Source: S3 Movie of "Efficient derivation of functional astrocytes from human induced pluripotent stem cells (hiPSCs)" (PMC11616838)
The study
The authors differentiate neural progenitor cells, derived from human iPSCs of healthy female donors, towards astrocytes: 21 days in induction medium with 2% serum, then 21 days in serum-free maturation medium with CNTF. They examine the cultures by morphology, markers, gene expression, cytokine secretion and calcium imaging.

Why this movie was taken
It is part of the functional testing of the cultures. It shows living astrocyte-stage cells (Day 42) from the BIOT.009 line, with no genetic modification described and no stimulus described for this recording. Cells were loaded with Fluo-4 Direct, a calcium indicator dye (green, brighter when intracellular calcium rises), with probenecid, an anion transporter inhibitor. Single panel, widefield-type automated imaging with FITC filter, 20x objective, one image per second for 5 min (301 frames). No clock or scale bar is visible in the frames supplied.

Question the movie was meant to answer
Does intracellular calcium change over time in these unstimulated cells, and if so in which cells, how often and with what spatial pattern?

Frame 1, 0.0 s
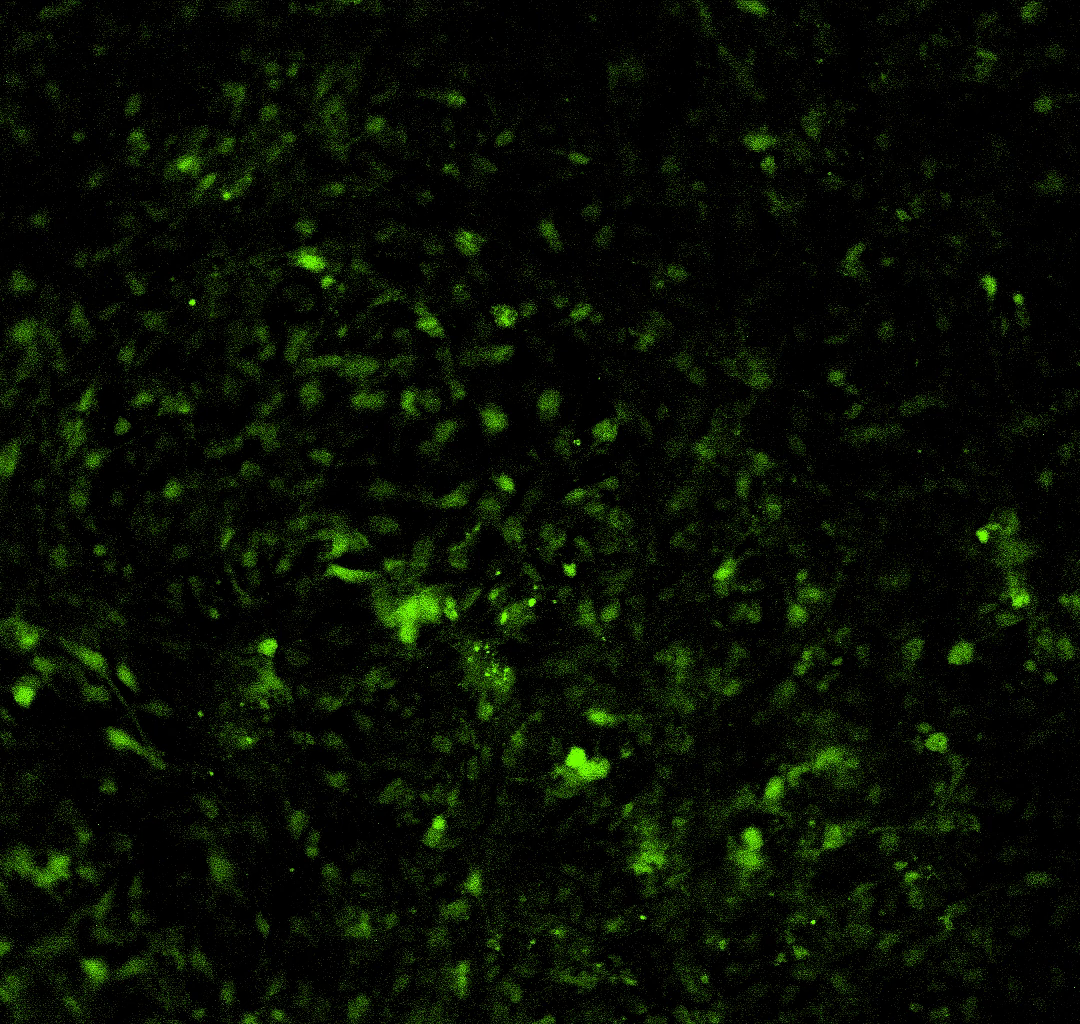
These are human iPSC-derived cells at the astrocyte stage, packed into a near-continuous layer. Astrocytes do not fire action potentials as neurons do. In other preparations they signal largely through cytosolic calcium: receptors for ATP or glutamate drive IP3 production, IP3 receptors release calcium from the ER, and SERCA pumps and plasma-membrane pumps clear it over seconds to tens of seconds. Gap junctions and released ATP can pass the signal to neighbours. With no stimulus described, the recording asks whether these cells produce such transients on their own, singly or in concert. Probenecid helps retain Fluo-4, but it is also known to block pannexin-1 channels, so it could dampen ATP-mediated spread.

At this moment most cells have dim, fairly even Fluo-4 signal in oval or elongated somata, consistent with low resting calcium; thin processes are seen on only a few. A minority are much brighter, including a broad patch near the centre and several compact, rounded cells. These may be caught mid-transient, but heavier dye loading, overlapping cells or poor health would look the same, since Fluo-4 is not ratiometric. One cell or small group holds bright puncta, probably dye trapped in vesicles or debris. Only change over time can separate these possibilities.

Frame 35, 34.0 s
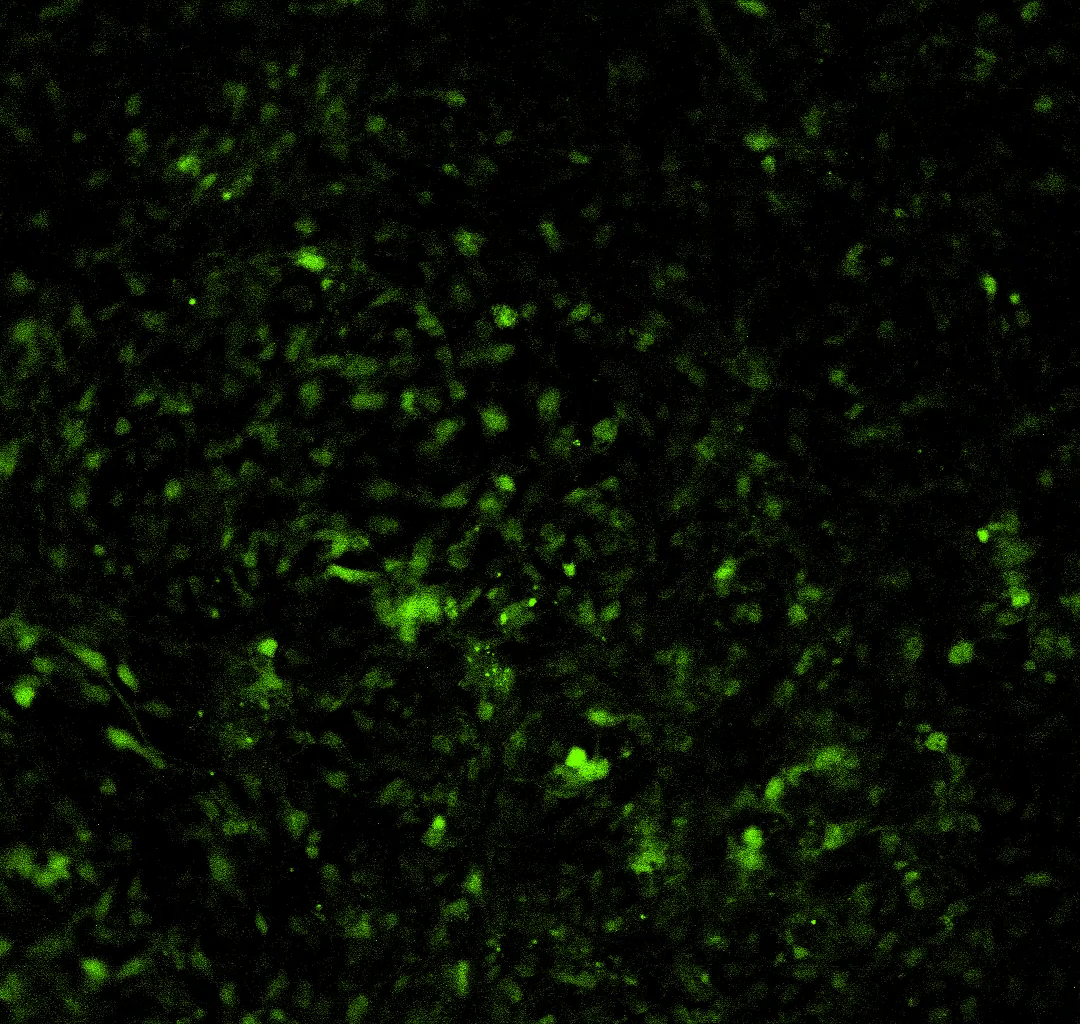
Most of these astrocyte-stage cells hold steady cytosolic calcium over this half minute, with no wave crossing the layer, but a few are already signalling on their own. The clearest is an elongated cell on the upper side of the central patch. Its Fluo-4 signal climbs from about 14 s, roughly doubles by 25 s and is falling by 34 s. That is a reversible transient lasting tens of seconds, which fits IP3-driven ER release followed by pumping, though the movie does not identify the source. Two other cells, one well above and left of the patch and one below and left of it, also peak around 25-32 s. They are far apart, so separate triggers are more likely than spread.

The patch itself is not uniform. The cell at its lower edge starts bright and loses about a quarter of its signal within 20 s, so it was probably caught as a calcium rise was ending. The patch core and the compact rounded cells stay bright, which favours heavy dye loading, cell overlap or a sustained calcium load. The puncta persist in place but fade gradually, as trapped dye that bleaches or leaks would. Activity so far is sparse and confined to single cells.

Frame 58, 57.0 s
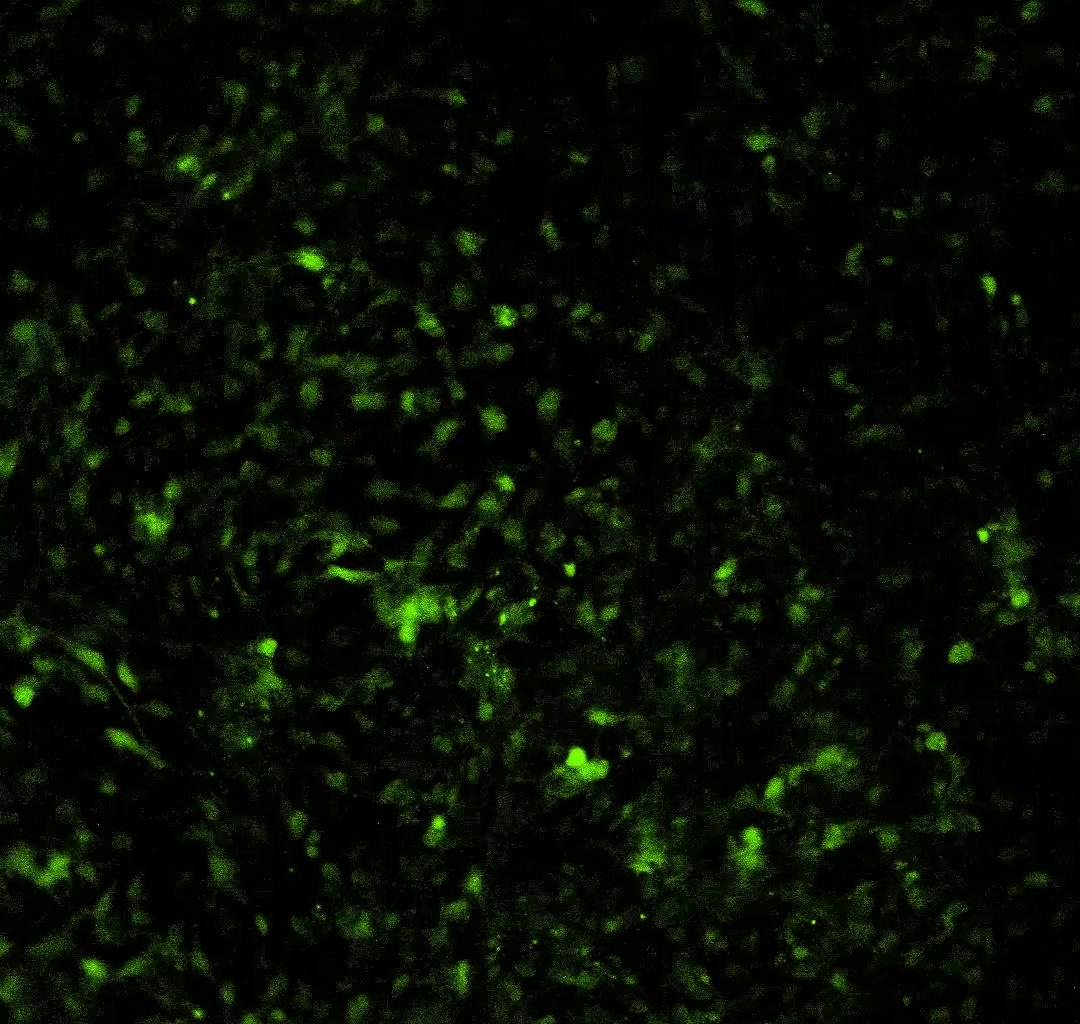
One cell left of the central patch now fires the largest spontaneous calcium transient so far. It lies near the surrounding dim level at 49 s, is slightly raised at 53 s and is bright across an irregular soma-sized area by 57 s. A rise mostly within 4 s in a single cell fits regenerative release through IP3 receptors, where calcium promotes further opening. The movie does not show the trigger, and entry across the plasma membrane could contribute. Its neighbours, including the already bright compact cell beside it, do not follow, so there is no sign of spread.

The cell at the lower edge of the patch also fires, jumping by about half between roughly 48 and 54 s, while the rest of the patch does not. Having dimmed in the first 20 s, it seems to be releasing calcium again.

A third kind of event is much briefer. Beside the bright string of cells to the lower right, a small elongated cell goes from almost dark to bright within about 2 s, near 44-46 s, and is nearly dark again by 51 s. So fast a cycle suggests a small calcium load cleared quickly, or a different cell type. These sites are scattered, and most of the layer stays quiet.

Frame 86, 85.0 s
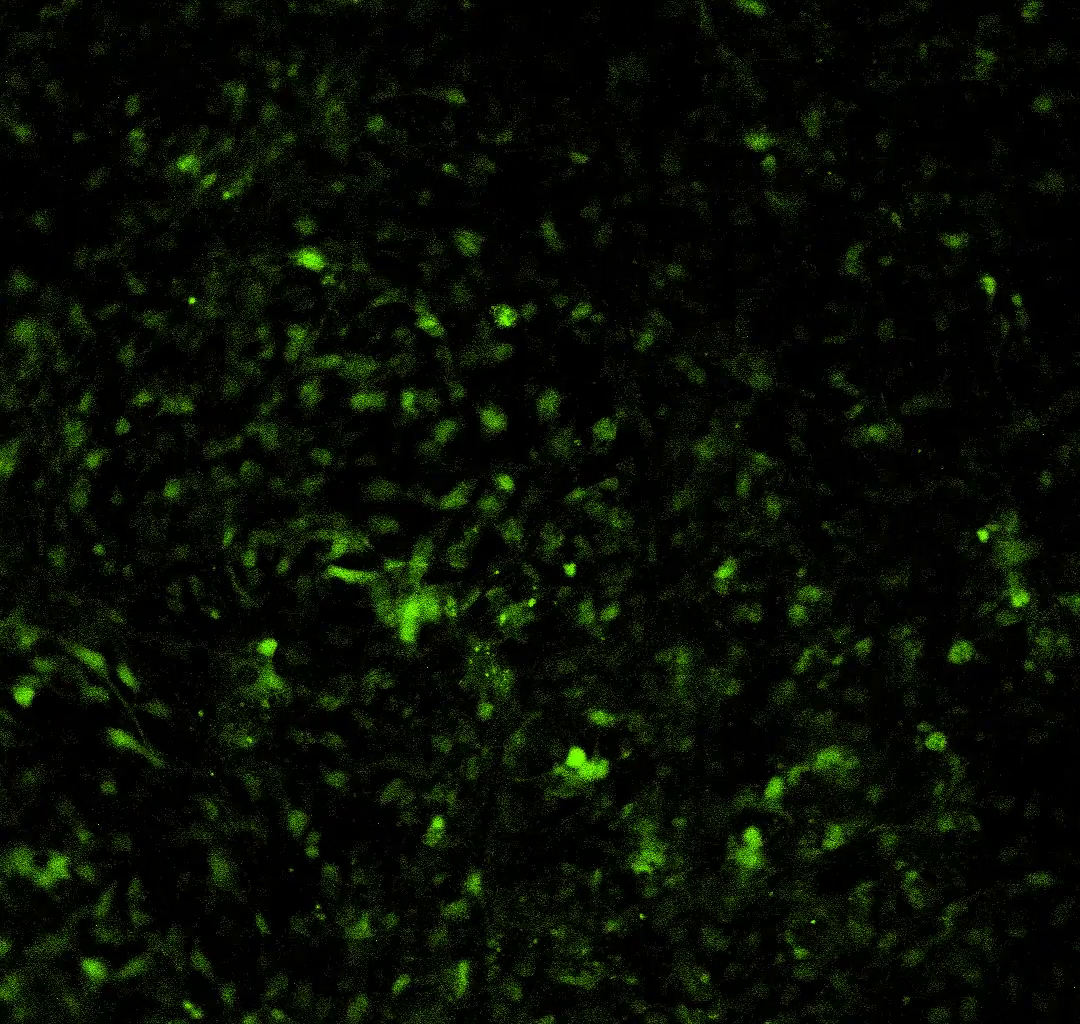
The cell left of the central patch completes its calcium transient. Its Fluo-4 signal is already lower at 62 s, about half its peak by 66 s, weak by 71 s and back to baseline near 80 s. A rise of about 4-6 s and a fall over some 20 s fits brief release followed by slower clearance, probably by SERCA and plasma-membrane pumps. Bleaching cannot explain this local loss, because the compact cell beside it keeps most of its signal. No neighbour fires in its wake.

Activity then appears elsewhere. A small cell in the sparse upper right region brightens from about 66 s, peaks near 71 s and is still well above its start at 85 s, so its elevation outlasts the first cell's. At the patch, the lower-edge cell falls and then rises again near 78 s, about 25 s after its previous rise. The elongated cell on the patch's upper side climbs a second time, doubling toward 85 s, roughly a minute after its first transient. Repeats in the same cells suggest ER stores that refill and IP3 receptors that recover. Another cell far to the right of the patch has nearly doubled its signal by 85 s. These sites start at different times and lie far apart, which favours cell-autonomous triggers over a spreading wave. Most cells remain quiet.

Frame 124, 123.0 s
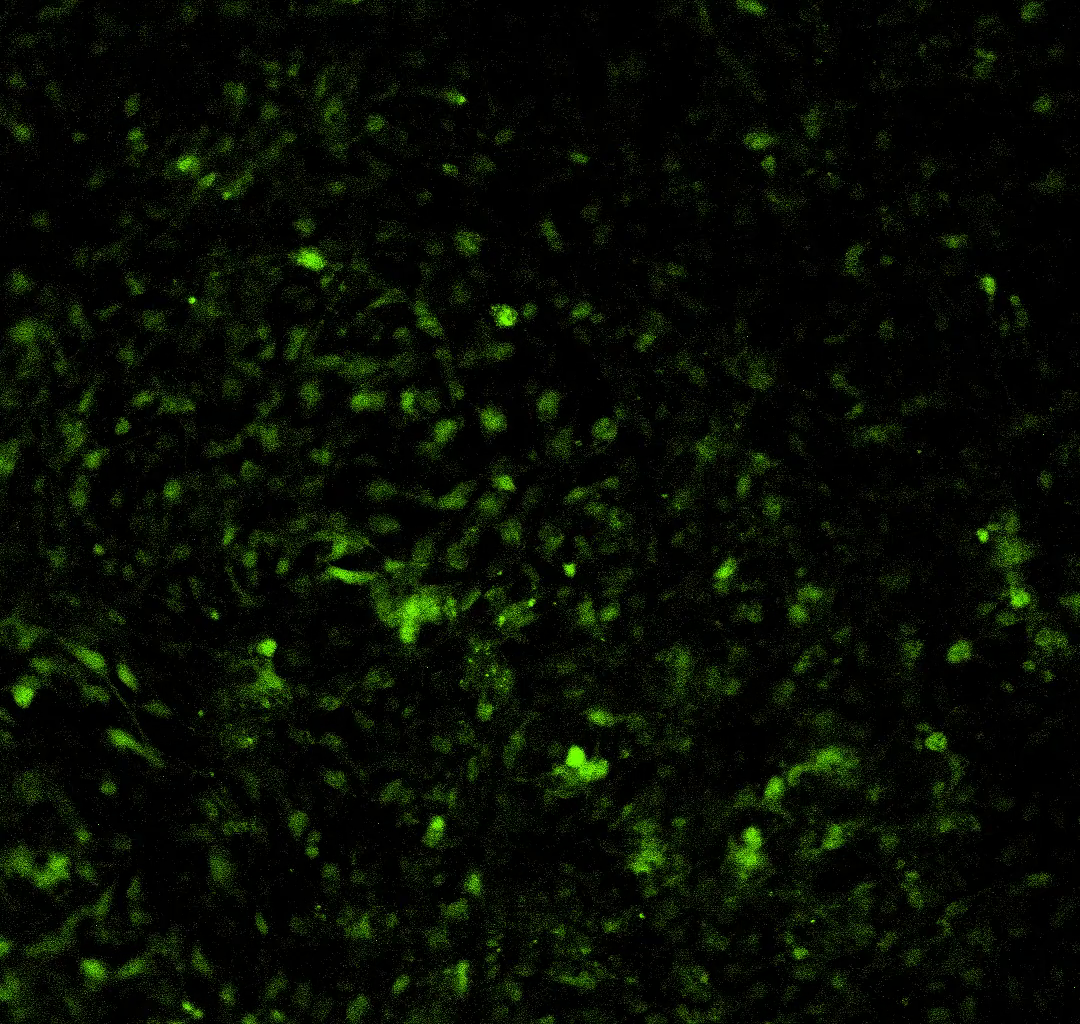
These cells continue to produce isolated calcium transients, some at new sites and some at old ones. The clearest comes from a cell upper left of the central patch, beside a persistently bright punctum. It is barely above the dim layer at 98 s, raised across a soma-sized area by 104 s, peaks near 108 s, is weaker by 117 s and approaches baseline by 123 s. That resembles the earlier transient left of the patch: fast release, slower pump-driven clearance. The static punctum is more likely trapped dye or debris than the calcium source.

Much briefer events also recur. The small elongated cell beside the bright lower-right string flashes again at about 93 s, as it did near 45 s, and a second small cell nearby flashes from 97 s. Each reaches its peak within about 2 s and is mostly dark within another 6 s.

Near the top, one end of an elongated cell gains a small bright spot between about 100 and 104 s and keeps part of it through 123 s. This may be a locally confined calcium rise, though dye shifting within the cell could look similar.

The riser far to the right, noted at 85 s, peaks near 91 s and then falls, and the cell on the patch's upper side also dims. No neighbours follow in sequence, so activity still looks asynchronous.

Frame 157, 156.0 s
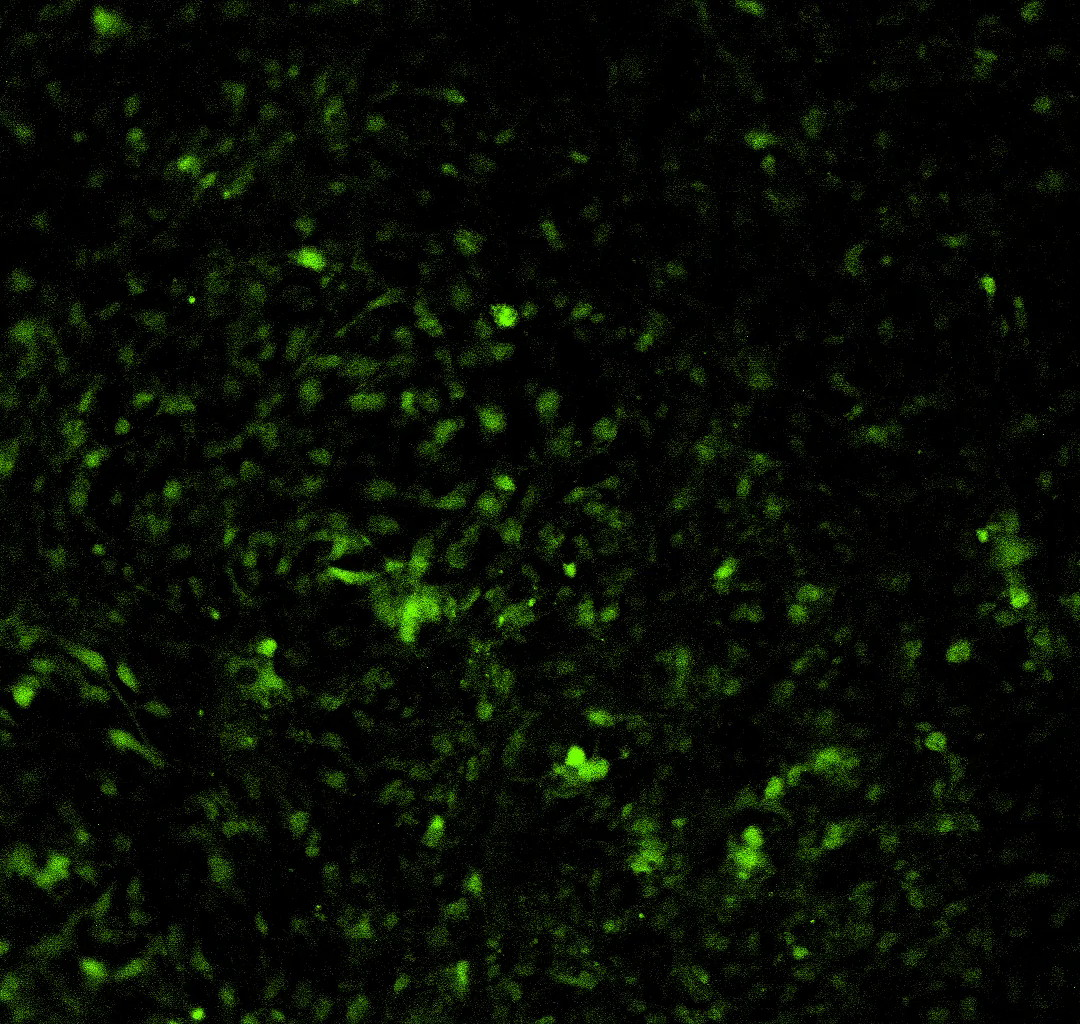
These astrocyte-stage cells keep producing isolated calcium rises, and one cell by the central patch is active for a third time. At the far upper left edge of the layer, a cell creeps up from about 145 s and then jumps to a bright, soma-wide signal between 150 and 154 s. A slow foot followed by a steep rise fits local release building until IP3 receptors open regeneratively, with no neighbour rising beside it.

The elongated cell on the patch's upper side brightens again from about 145 s. Its rises near 25, 89 and now beyond 150 s fill the same outline at intervals of roughly a minute. That is good evidence for one repeatedly active cell, perhaps paced by ER refilling and receptor recovery.

A compact cell at the bottom edge behaves differently. It was already a little brighter since about 50 s, and more than doubles between 145 and 156 s. It could be starting a sustained calcium load, although this is too short a view to tell.

Above the patch, a slender cell and its process become easier to see by 150-156 s, suggesting a modest rise beyond the soma. The bright spot at the end of the top elongated cell fades, favouring a transient local signal over permanently trapped dye. The brief lower-right flashes recur near 131 and 147 s. The sites remain scattered, with no travelling wave.

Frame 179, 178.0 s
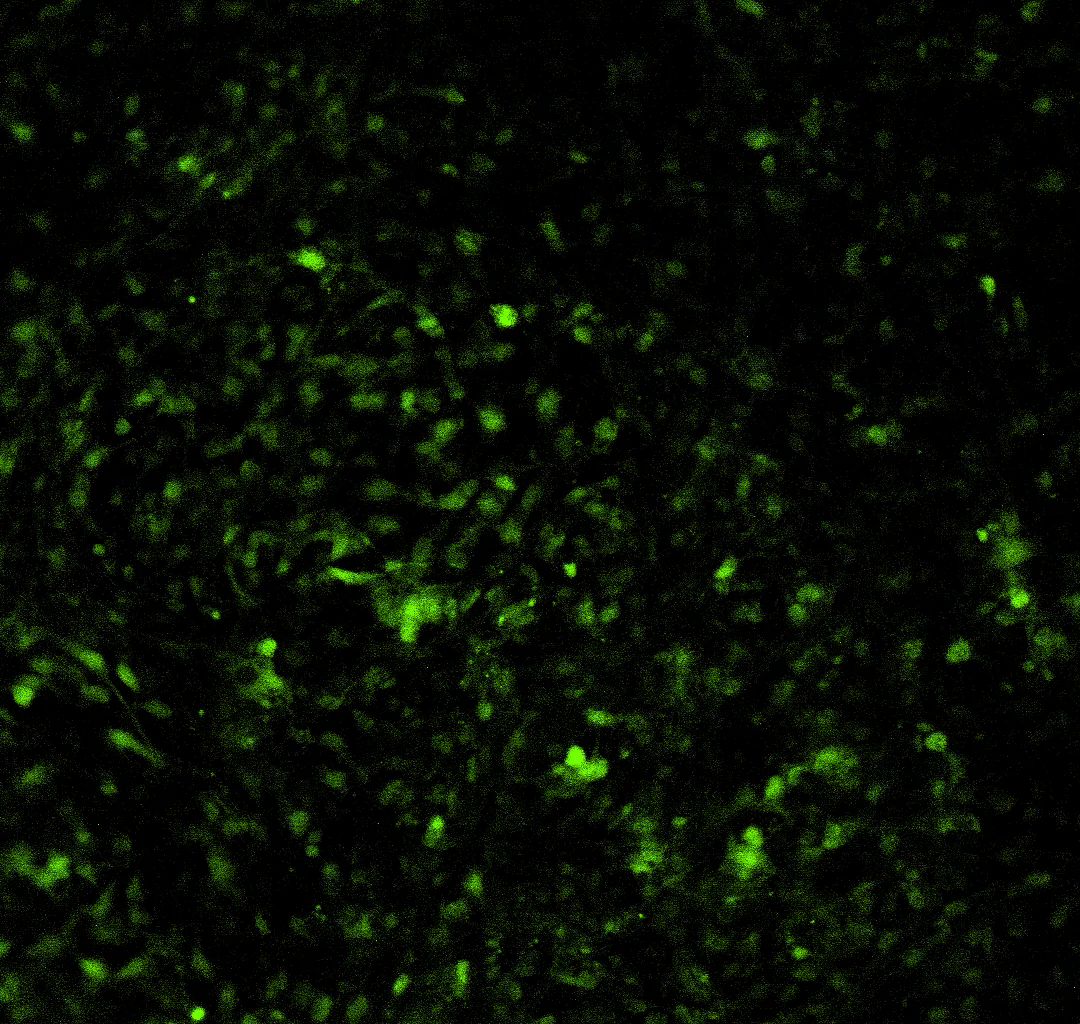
The cell left of the central patch fires again. It is the same irregular soma that fired near 57 s: slightly raised at 156 s, bright across its full outline by 160 s, weaker by 167 s and about half-way back by 171 s. The repeat after roughly 104 s matches the first event in size and shape, as expected if its ER store refills and its receptors recover between releases. No neighbour fires after it on either occasion. The cell at the far upper left edge falls from its peak near 155 s to a little above background by about 171 s, so it too clears its calcium within tens of seconds.

The cell on the patch's upper side peaks near 158 s and fades by 178 s, completing its third slow rise, while the patch's core stays bright. Just right of the punctate cell above the patch, a soma that was dim at 160 s begins to brighten near 167 s and is about five times brighter by 178 s. Its ten-second climb is slower than the regenerative jumps elsewhere.

The cell far to the right that rose near 91 s also rises a second time, near 168 s. The compact cell at the bottom edge keeps its high signal and does not recover. Most cells remain steady, and triggering still looks local.

